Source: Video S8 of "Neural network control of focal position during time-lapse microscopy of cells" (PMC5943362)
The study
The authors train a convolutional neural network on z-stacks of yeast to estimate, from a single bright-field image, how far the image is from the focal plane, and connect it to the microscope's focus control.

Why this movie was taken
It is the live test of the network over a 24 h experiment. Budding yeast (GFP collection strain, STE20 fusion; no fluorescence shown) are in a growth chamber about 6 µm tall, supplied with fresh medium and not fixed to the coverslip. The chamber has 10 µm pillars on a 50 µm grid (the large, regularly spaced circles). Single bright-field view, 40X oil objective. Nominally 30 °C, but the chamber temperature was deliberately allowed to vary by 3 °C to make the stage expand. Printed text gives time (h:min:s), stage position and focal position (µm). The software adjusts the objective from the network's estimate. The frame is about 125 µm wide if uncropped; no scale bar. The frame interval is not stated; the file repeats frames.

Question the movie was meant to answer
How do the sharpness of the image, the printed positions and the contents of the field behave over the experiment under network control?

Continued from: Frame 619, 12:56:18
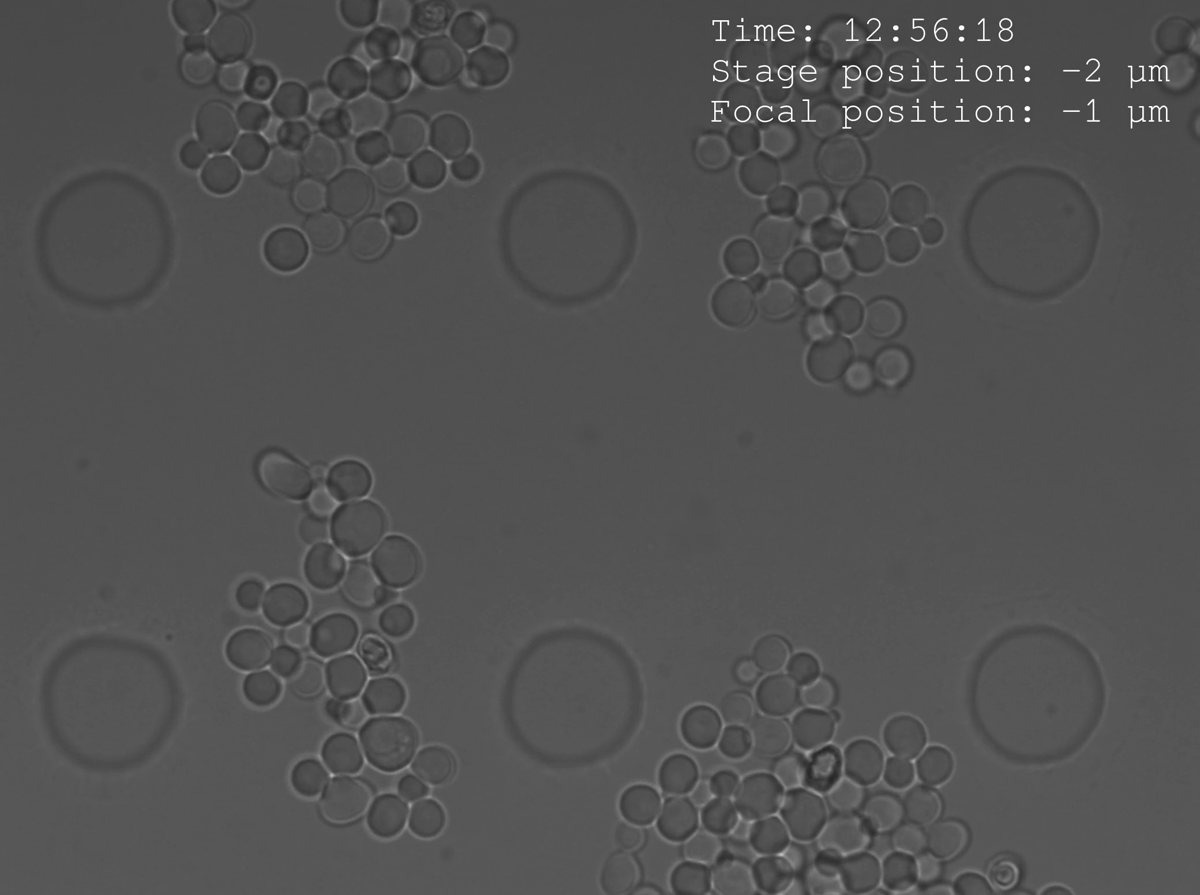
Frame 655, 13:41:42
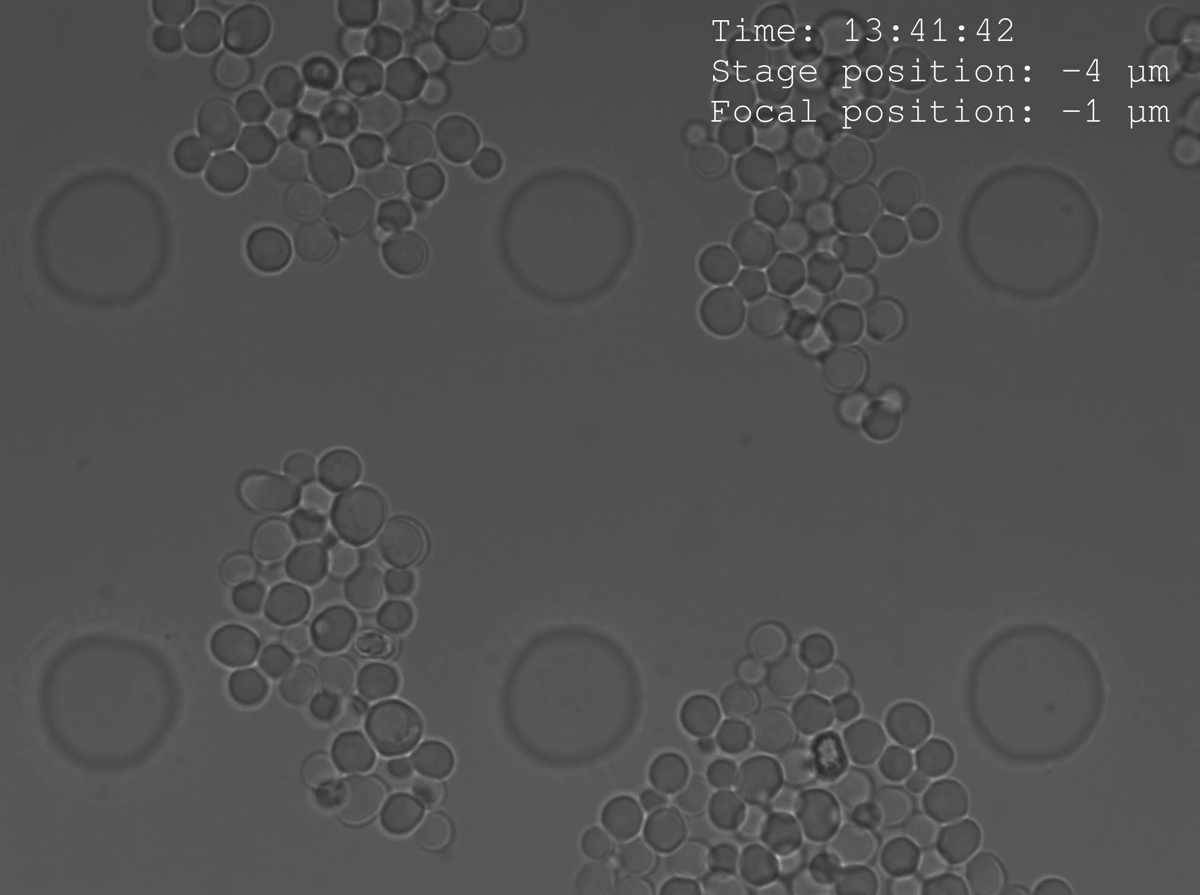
Growth packs the colonies more tightly, while flow still adds and removes loose cells. The chain grows from about thirty to thirty-seven cells, counting buds, but two of these, about 4.5 and 3.5 µm wide, appear pale in the notch below its elongated end cell between 13:24 and 13:26. That is too sudden for growth, so they were probably carried in or exposed from another height. The elongated cell folds back toward the cluster. Three chain cells, including the lowest, turn pale while their neighbours stay dark and focal position reads −1 µm almost throughout. Unequal displacement within the chamber is more likely than a change in health.

At the tip of the upper-right colony, the attached pair swings about 5 µm outward without detaching. A small bright body first overlaps one cell and then emerges at its edge by 13:41; it is probably a bud above or below its mother, exposed as the pair rolls.

The collapsed chain cell and the dark collapsed lower-right cell remain in place. The second failing lower-right cell, a small ringed body at the colony's edge, vanishes between 13:26 and 13:29, washed away or pushed out of view.

Stage position moves only between −1 and −4 µm, and outlines stay readable.

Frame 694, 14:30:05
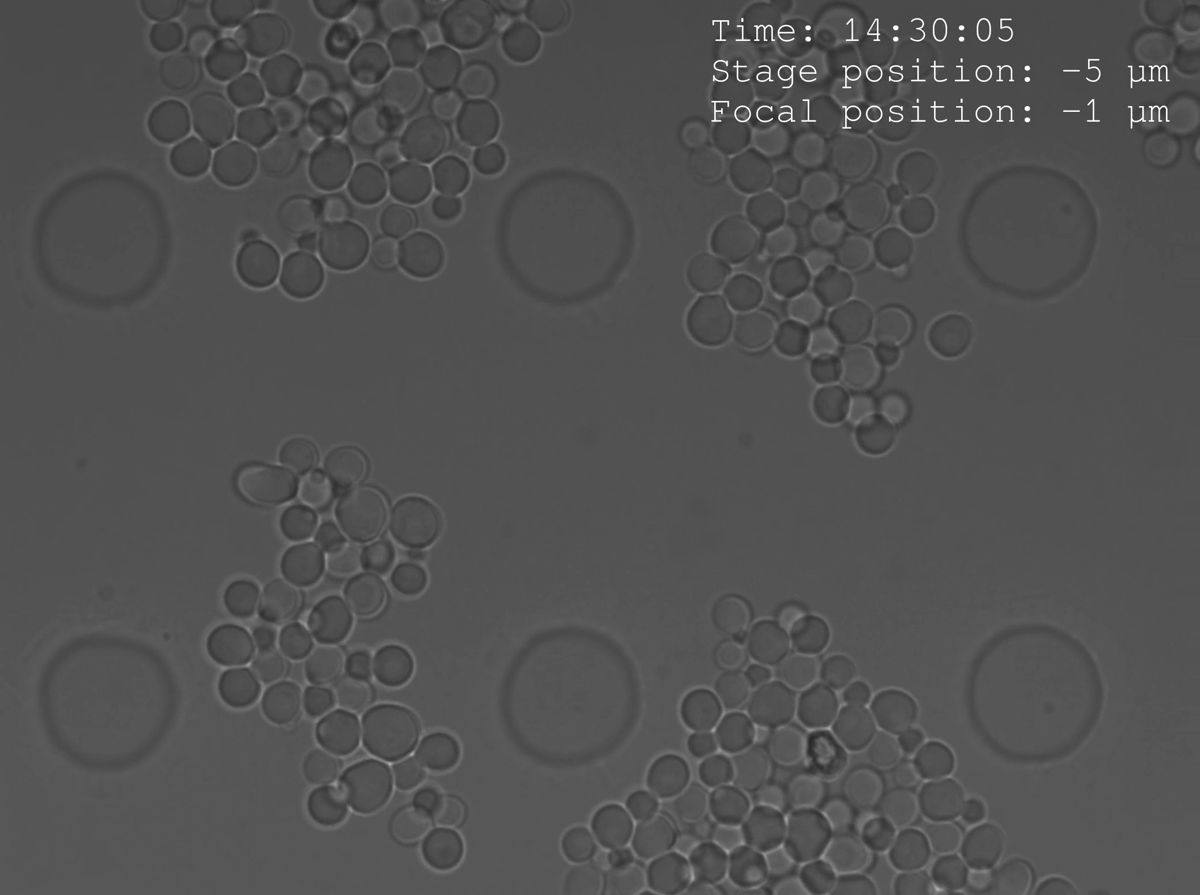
The colonies now break up along weak contacts, as growth and probably flow pull on them. At the lower edge of the upper-left colony, about seven cells draw away as a group, opening a gap by 14:06; their separation is incomplete, since a few pale cells may still bridge it. One member forms a small bud by about then, so the moving group keeps cycling.

The chain stays near 37–39 cells, counting buds, because loss roughly offsets growth. The two pale cells in the notch below its elongated cell vanish together between 13:46 and 13:49, so they were only visitors or sank out of view. Its collapsed cell, held in place for hours, disappears between 14:26 and 14:28, probably washed out or displaced as its neighbours rearranged; the dark collapsed lower-right cell remains. A lone cell appears beside the upper-right colony by 13:59 and then barely moves, perhaps an arrival that lodged. The bright body at that colony's tip is now a rounded small cell, supporting the bud interpretation.

Stage position rises briefly from −5 to −2 µm and returns, while focal position swings from −2 to 0 µm before settling at −1, consistent with a fast drift being corrected.

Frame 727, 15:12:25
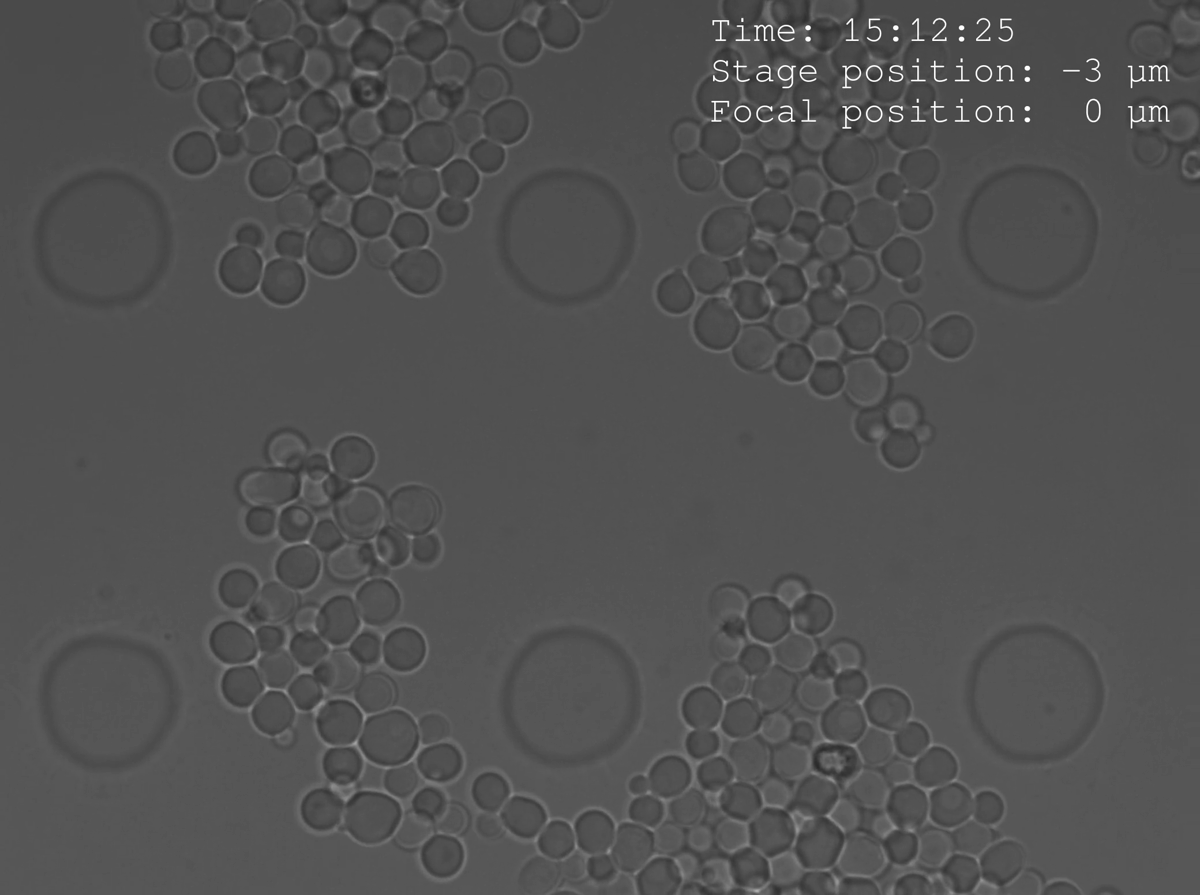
Growth and probably flow are now bringing separate colonies together. The lower-right colony's left edge lengthens abruptly between 14:57 and 15:00: two large cells and a small pale one appear there, and the row then holds its place, nearly touching the chain's lower end. A large cell was already visible below this row at the field's edge from about 14:50, so the group probably swung in from beyond the field rather than arriving free in the medium. A single cell likewise appears on the upper-right colony's left flank by 14:37 and stays.

The upper-left group I described as drawing away closes most of its gap by 15:12, so that separation was reversible. Its bud has widened to nearly 3 µm. The upper-right colony's tip shifts outward by about 2–3 µm, and a new bud is visible there by about 15:00. The chain reaches roughly 44 cells, counting buds, including a tiny one on its left flank, so growth again outpaces loss.

The collapsed lower-right cell regains a bright core, probably by tilting rather than recovering.

Stage position stays at −5 to −3 µm and focal position at −1 to 0 µm; outlines stay readable.

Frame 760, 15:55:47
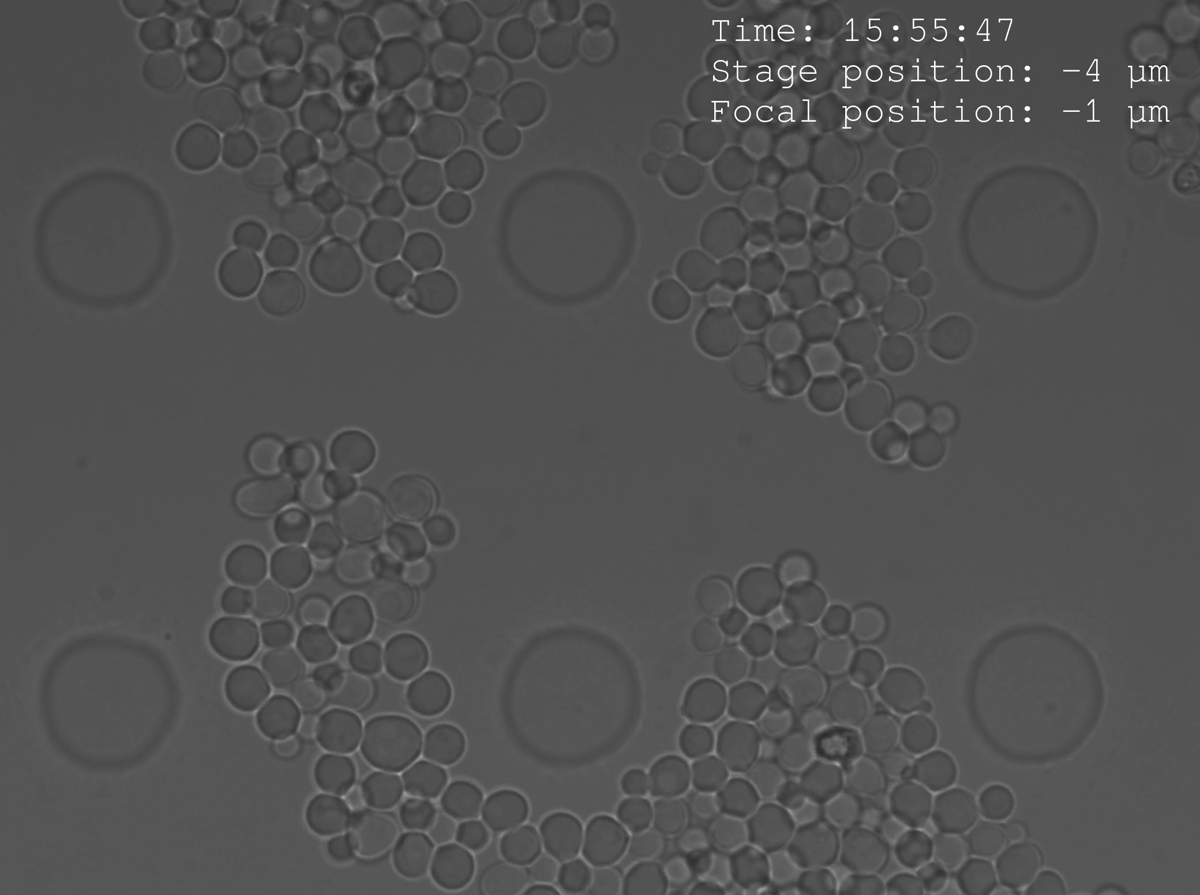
The chain and the lower-right colony now join, so these formerly separate populations form one arc of cells. Contact is established by about 15:20, and growth then packs the junction until cells run side by side without a gap. The merger probably needs no strong adhesion: expansion from both sides presses the surfaces together.

Budding continues throughout. The chain reaches roughly 50 cells, counting buds, from about 44, and its tiny left-flank bud widens from about 1 to 2–2.5 µm. The bud at the upper-right colony's tip grows to about 3 µm, while the cells around it spread slightly apart yet stay attached. The neighbouring lone cell hardly moves, consistent with lodging in the chamber. The collapsed lower-right cell stays dark-rimmed but is carried about 1.5 µm toward the colony's tip, passively displaced by growing neighbours.

Stage position varies from −5 to −2 µm while focal position settles at −1 µm. Bright interiors come and go across many tightly packed cells, suggesting small focal or height differences rather than physiology.

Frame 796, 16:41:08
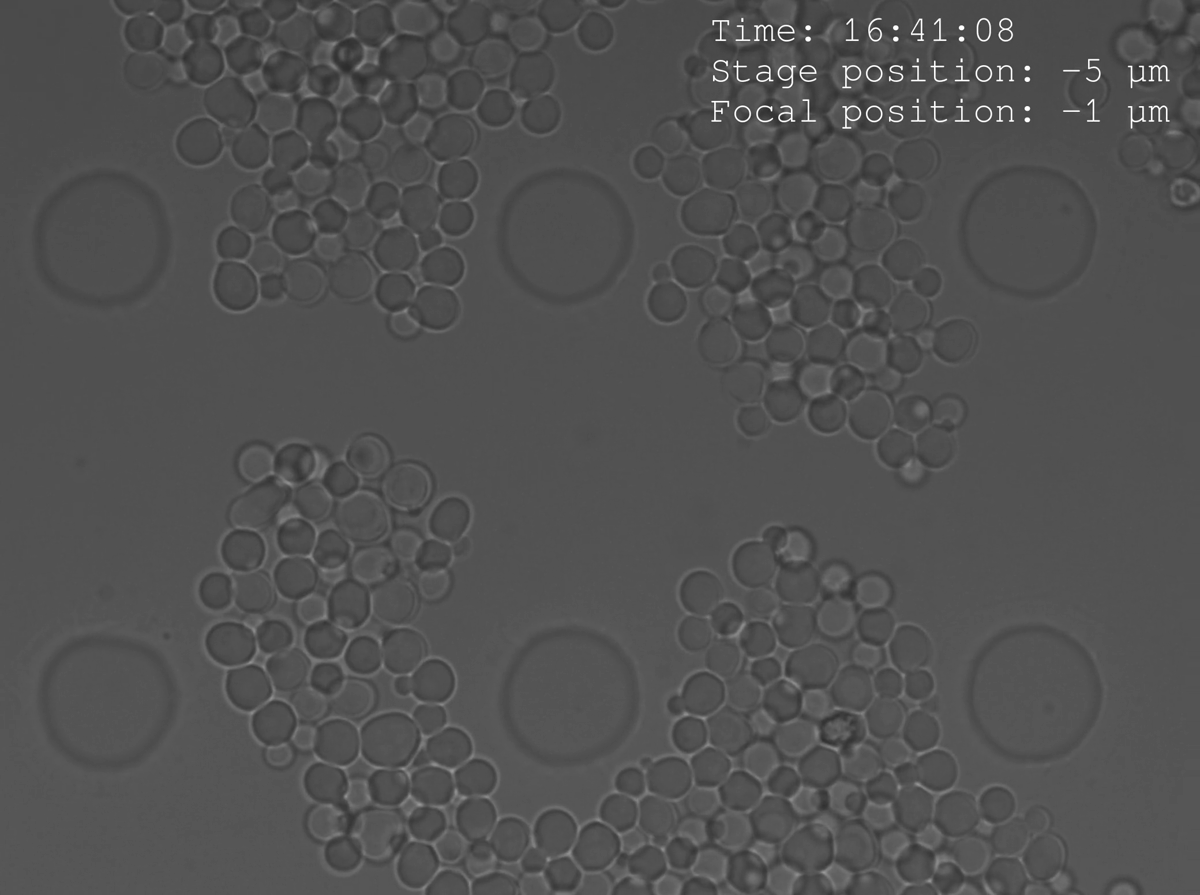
Interior growth is now spreading the packed colonies outward, while new buds keep forming at their edges. In the upper-left colony, a cavity among the returned group closes as cells press together. A dark-rimmed cell deeper inside moves about 3–4 µm away from that edge, as expected if dividing cells push their neighbours apart.

In the lower-right colony, a flank cell has a tiny bud by 16:15. A right-flank daughter at the chain's upper end widens from about 3 to over 4 µm, and a small projection is visible beside it by 16:31, possibly its first bud. At the upper-right colony, a bright body at the tip grows to about 2.5 µm. A 3 µm cell emerges lower on that edge by 16:26, too quickly for growth alone, so it probably rolled out from behind a neighbour.

The collapsed lower-right cell moves roughly another 1.5 µm, passively.

Interiors brighten at about 16:12–16:15 and revert by 16:17 while focal position reads −1 µm throughout. Stage position steps from −5 to −3 µm at 16:14, suggesting a correction of an optical shift smaller than the focal readout resolves. Otherwise stage position varies only between −4 and −5 µm.

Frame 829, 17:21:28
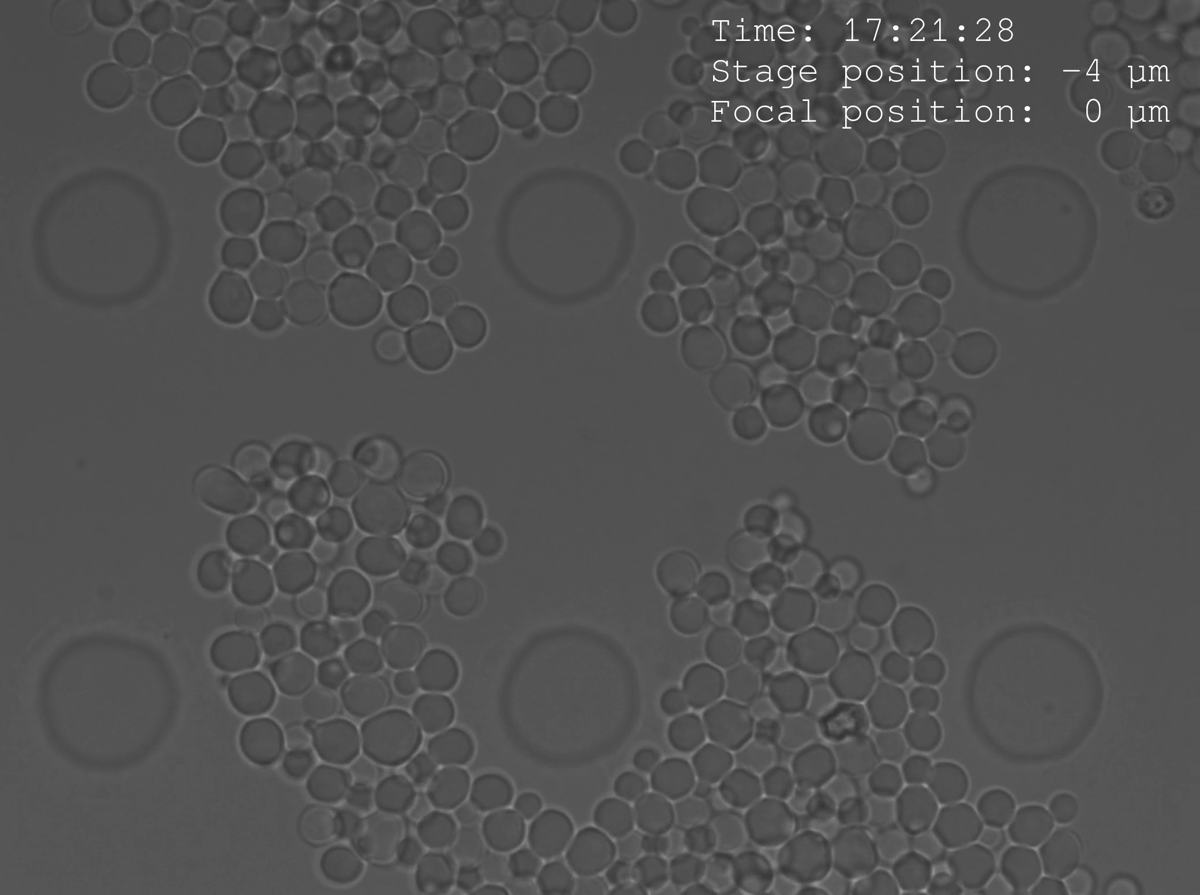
Growth inside the packed colonies keeps pushing their edges outward, and weakly held cells move in jumps. At the lower tip of the upper-left colony, a budded mother and her neighbour move about 4–6 µm outward, roughly half of it in the last eight minutes, between 17:13 and 17:21. At the chain's upper end, the elongated cell swings outward around 17:06–17:13 as a narrow break below this end group widens. Such speed suggests a contact slipping under accumulated push, or flow, rather than growth alone.

The projection beside the chain's right-flank daughter was indeed a bud: it enlarges steadily from about 1.5 to 3 µm while staying attached, as polarized secretion would produce. A left-flank bud on the upper-right colony also grows, from about 2 to 3 µm. A granular, dark-rimmed cell at the far-right edge is carried inward about 3 µm, possibly another failing cell.

Stage position stays between −5 and −3 µm. Packed interiors tend to be brighter at focal position −1 and darker at 0, but only weakly, so focus explains part of this contrast and differences in cell height probably explain the rest.

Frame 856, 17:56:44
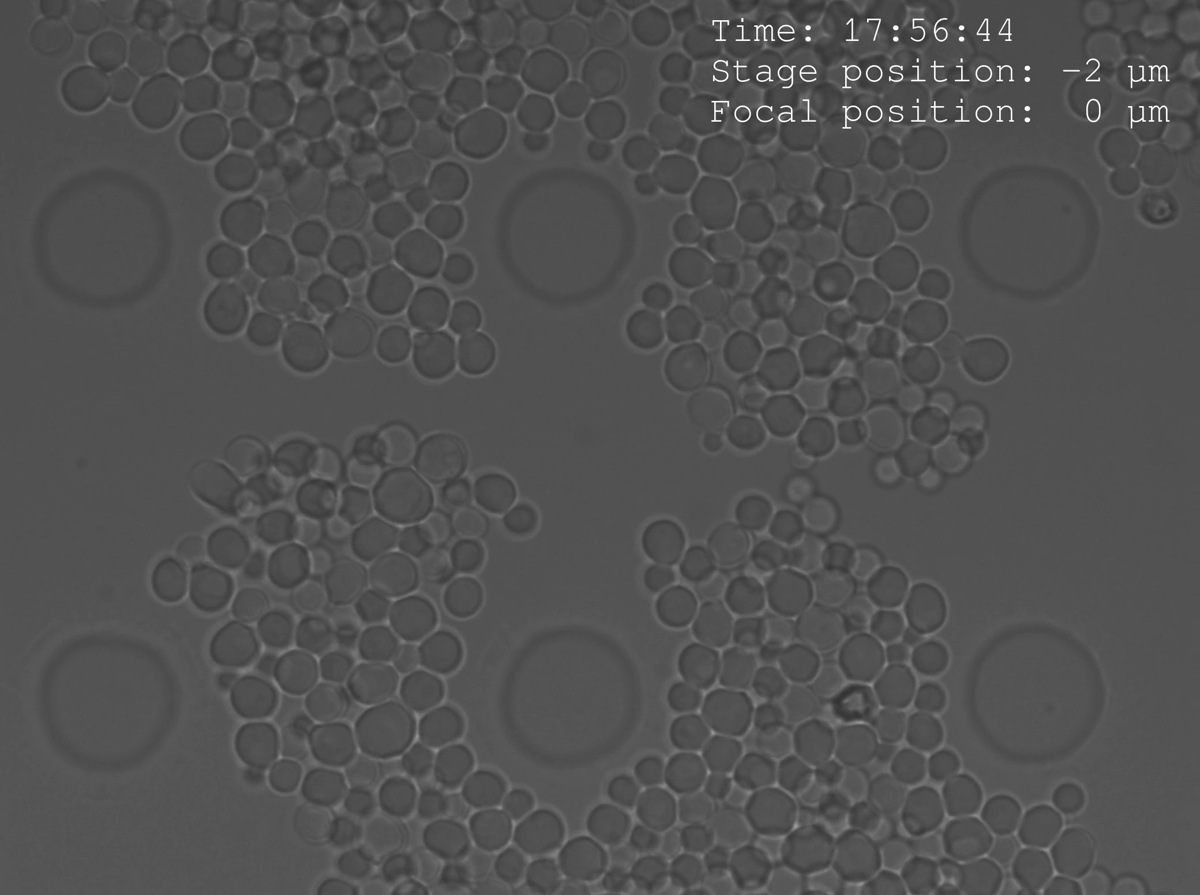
The colonies are now expanding into the last free space between them, as interior divisions keep pushing cells outward. The upper-left colony's right flank spreads until it nearly meets the upper-right colony, and the open gap between the upper-right and lower-right colonies shrinks to about 2 µm. At the chain's upper end, two left-flank cells move about 4–5 µm outward, mostly after 17:38. A cell now occupies the break below this group, so that break was another reversible separation. The budded mother on the opposite flank travels about 4 µm with her bud still attached.

Budding supplies the push: a large pale cell on the upper-right colony's lower left edge has a tiny bud by 17:38, which reaches nearly 2 µm by 17:56. A small cell appears between two lower-right flank cells within about 7 min, probably rolled into view rather than newly grown.

The collapsed lower-right cell is carried another 2 µm toward the tip. Stage position rises from −4 to −2 µm while focal position stays at −1 to 0 µm and outlines remain readable.

